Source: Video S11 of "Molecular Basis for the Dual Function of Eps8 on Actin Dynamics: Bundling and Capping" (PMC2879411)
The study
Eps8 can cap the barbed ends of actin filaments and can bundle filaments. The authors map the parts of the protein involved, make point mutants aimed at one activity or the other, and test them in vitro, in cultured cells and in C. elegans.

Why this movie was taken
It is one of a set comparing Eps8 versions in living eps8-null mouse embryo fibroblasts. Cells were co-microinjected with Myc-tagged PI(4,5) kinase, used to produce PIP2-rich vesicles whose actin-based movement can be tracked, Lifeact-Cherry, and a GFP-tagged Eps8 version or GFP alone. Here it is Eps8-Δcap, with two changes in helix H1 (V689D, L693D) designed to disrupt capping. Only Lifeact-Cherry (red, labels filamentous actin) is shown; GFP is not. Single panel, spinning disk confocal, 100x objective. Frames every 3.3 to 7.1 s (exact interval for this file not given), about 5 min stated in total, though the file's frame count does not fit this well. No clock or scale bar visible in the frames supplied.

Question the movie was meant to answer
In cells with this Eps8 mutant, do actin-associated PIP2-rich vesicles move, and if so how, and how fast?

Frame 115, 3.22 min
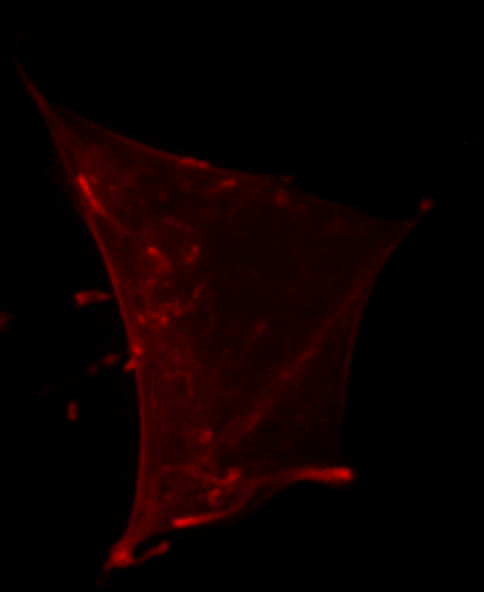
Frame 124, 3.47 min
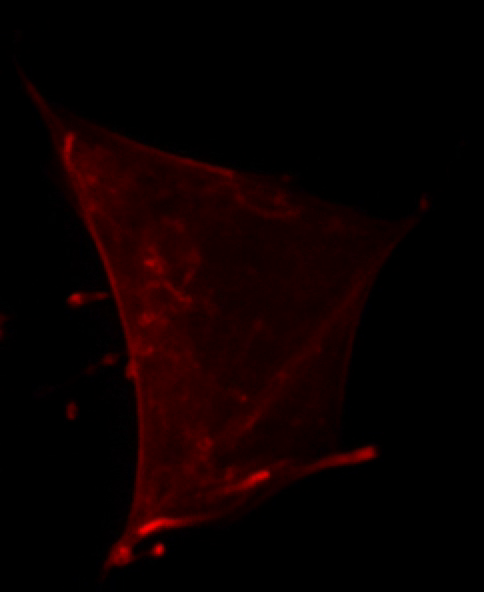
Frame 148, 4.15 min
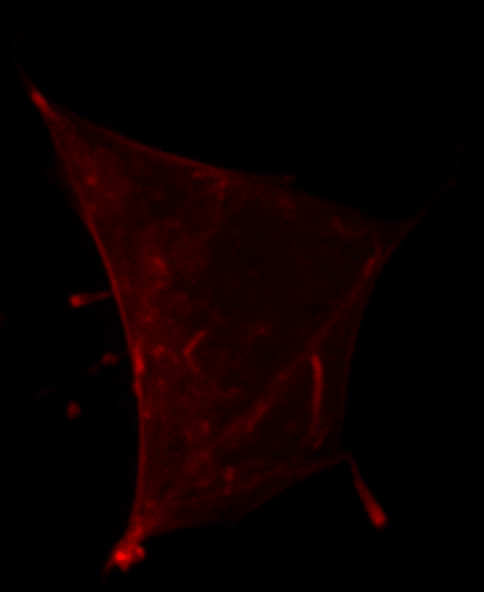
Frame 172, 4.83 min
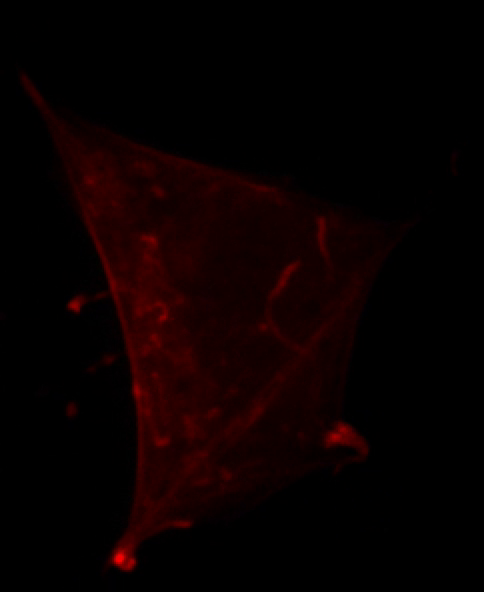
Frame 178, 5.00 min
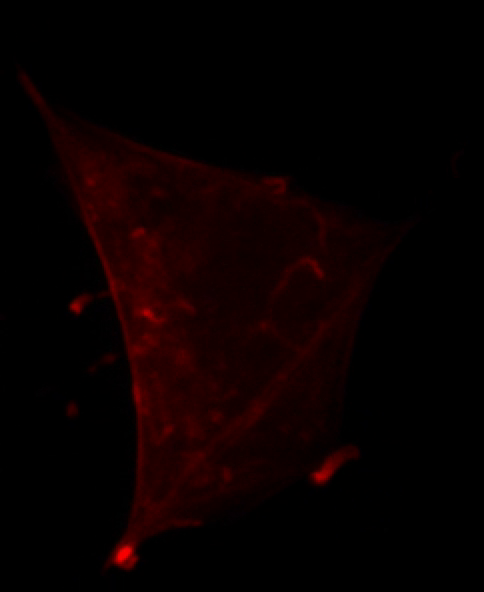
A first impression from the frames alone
The protruding comet becomes a stiff rod on a soft hinge, possibly because its old tail disassembles inside the tube. Seen: at 3.4-3.8 min the comet extends almost in line with the border. From about 3.98 min it bends sharply at the corner, with a dense distal part and a thinner, dimmer base, and then swings through large angles. Inference: assembly keeps the tip stiff, while normal tail turnover removes the older actin at the base. That would leave a nearly empty membrane neck that acts as a hinge and cuts the vesicle off from its push-off point. This links the onset of swinging to comet turnover, which the notes do not do. It would also explain why lengthening stops once swinging is under way.

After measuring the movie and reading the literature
Escaped actin comet thins at base, then swings
In one cell, one actin comet pushed out past the cell corner lost about 70% of its actin signal at the base over some 30 seconds while still straight, and then swung through large angles; whether the loss caused the swinging is untested, and similar rods in another movie swing with brighter bases.

Two tests that the idea needs are missing: no membrane marker shows the tube, and no mark on the actin separates disassembly from sliding. Its general form came out against in the one other rod I measured. What follows rests on one protruding comet in one cell.

A vesicle with an actin comet can push out the cell border. In Video S11 one runs along the lower edge and leaves at the side corner. The file has 60 distinct images, about 5.1 s apart if the stated 5 min is right.

Seen: from frame 118 to 136 the comet continues the line of the border, while bleach-corrected Lifeact just outside the corner falls from 1572 to 464 and the tip stays bright. The angle then goes from +13 to -7, -22, -43, -58, -72 and -109 degrees. A dim neck grows to 30 px while the dense rod stays 41-54 px. In 5 of 5 clearly hinged images the bend lies within 10 px of the signal minimum. From frame 154 a pivot lies at the rod base; frame 157 shows several projected copies meeting there.

Interpretation: tail aging is a sufficient source of the neck. Base half-time is 11-16 s, somewhat slower than about 7 s in comets inside the cell, so no special neck loss is required. But a tapered rod sliding outward would also dim a fixed place.

Against the reading: length rose from 55 to 78 px after turning began; the first turn at 139 had no sharp corner hinge; bend and minimum separate at 166-169; the base never became empty (156-246); the rod's proximal end was bright again at 163-166 and the rod curled at 169-178. In S13 a rod swings throughout with base/tip ratio median 0.58, up to 0.97; the relation to the next turn is not significant (rho -0.27, p 0.33, n = 15). Swinging rods appear in 2 of 4 other movies, S9 and S13, but the order "dims, then swings" in 0 of 4.

Loss of side support, buckling, a second comet beside the corner at the same moment, or fluid motion remain open.

The source passages and Figure S7 report speed only. The nearest paper opened describes neck actin collapse and a membrane tether in Shigella protrusions. Filopodia sweep by another cause. A classic Listeria paper could not be opened. What is left as new is a vesicle case in open medium with a time course and a swing: modest, and a new case of a known kind.

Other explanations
1. Rod slides outward and draws out a thin neck, with no disassembly (25%). For: dense length stays 41-54 px while the tip advances. Against: from 139 to 145 the neck grew 21 px while the tip moved out 8 px, though this depends on the threshold. Needs marked actin.
2. Loss of side support (25%): the rod follows the border and pivots once most of it is past the corner. For: early bend at the corner. Against: the later pivot is at the rod base. Can act together with thinning.
3. Buckling by continued tip assembly or off-axis thrust (20%). For: length still grows at onset, first bend not sharply at the corner, later curling, S13 swings with brighter bases. Against: 142-154 bend near the dim stretch.
4. Second comet that ran along the lower edge and turned up beside the corner in frames 133-142 (10%). Coincident; one event cannot exclude it.
5. Medium flow or thermal motion as the driving force (15%). Not tested.
6. Myosin-driven twist as in filopodia (5%). Not tested.
7. Bleaching, saturation or focus as the cause of the dim base (5%). Bright tip and correction speak against; tilt remains possible.
These overlap and do not sum to 1.

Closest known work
Nearest: PMC12165337 (opened). It states, citing earlier work, that after a brief elongation of a Shigella protrusion the actin network in the neck collapses and leaves a vacuole-like protrusion on a membranous tether. Same: comet-driven protrusion, neck actin loss, dense distal part implied. Differs: a bacterium entering a neighbour cell, a signal-dependent stage, and no hinge or swing in the passages read. Left as new: a vesicle in place of a bacterium, free in the medium, a base-signal time course, and the swing (1 event).
PMC8960877 (opened): filopodia sweep and buckle by twist of their actin shaft; same sweeping about an anchor, different structure and cause.
PMC3728924 (opened) and PMC3236215 (opened): no matching passage with the terms used.
PMC1785326 (Robbins 1999, Listeria protrusions): could not be opened; it may contain the closest description, so novelty is limited.
PMC3930863: seen only in search.

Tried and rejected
Near-empty base as a general requirement: the measured S13 rod swings with base/tip 0.43-0.97 and no significant relation to turn size. Lengthening stops at swing onset: it continued 55 to 78 px. Special, faster actin loss in the neck: the corner loses signal more slowly than inner tails. My first wording that the rates are about equal was also dropped. Splayed bundle at frame 157: better read as copies of one turning rod. Saturation and bleaching as the cause of the base/tip contrast: not supported. Not run: automatic tracking of all protrusions, S9 base/tip ratios, common-motion test for flow.

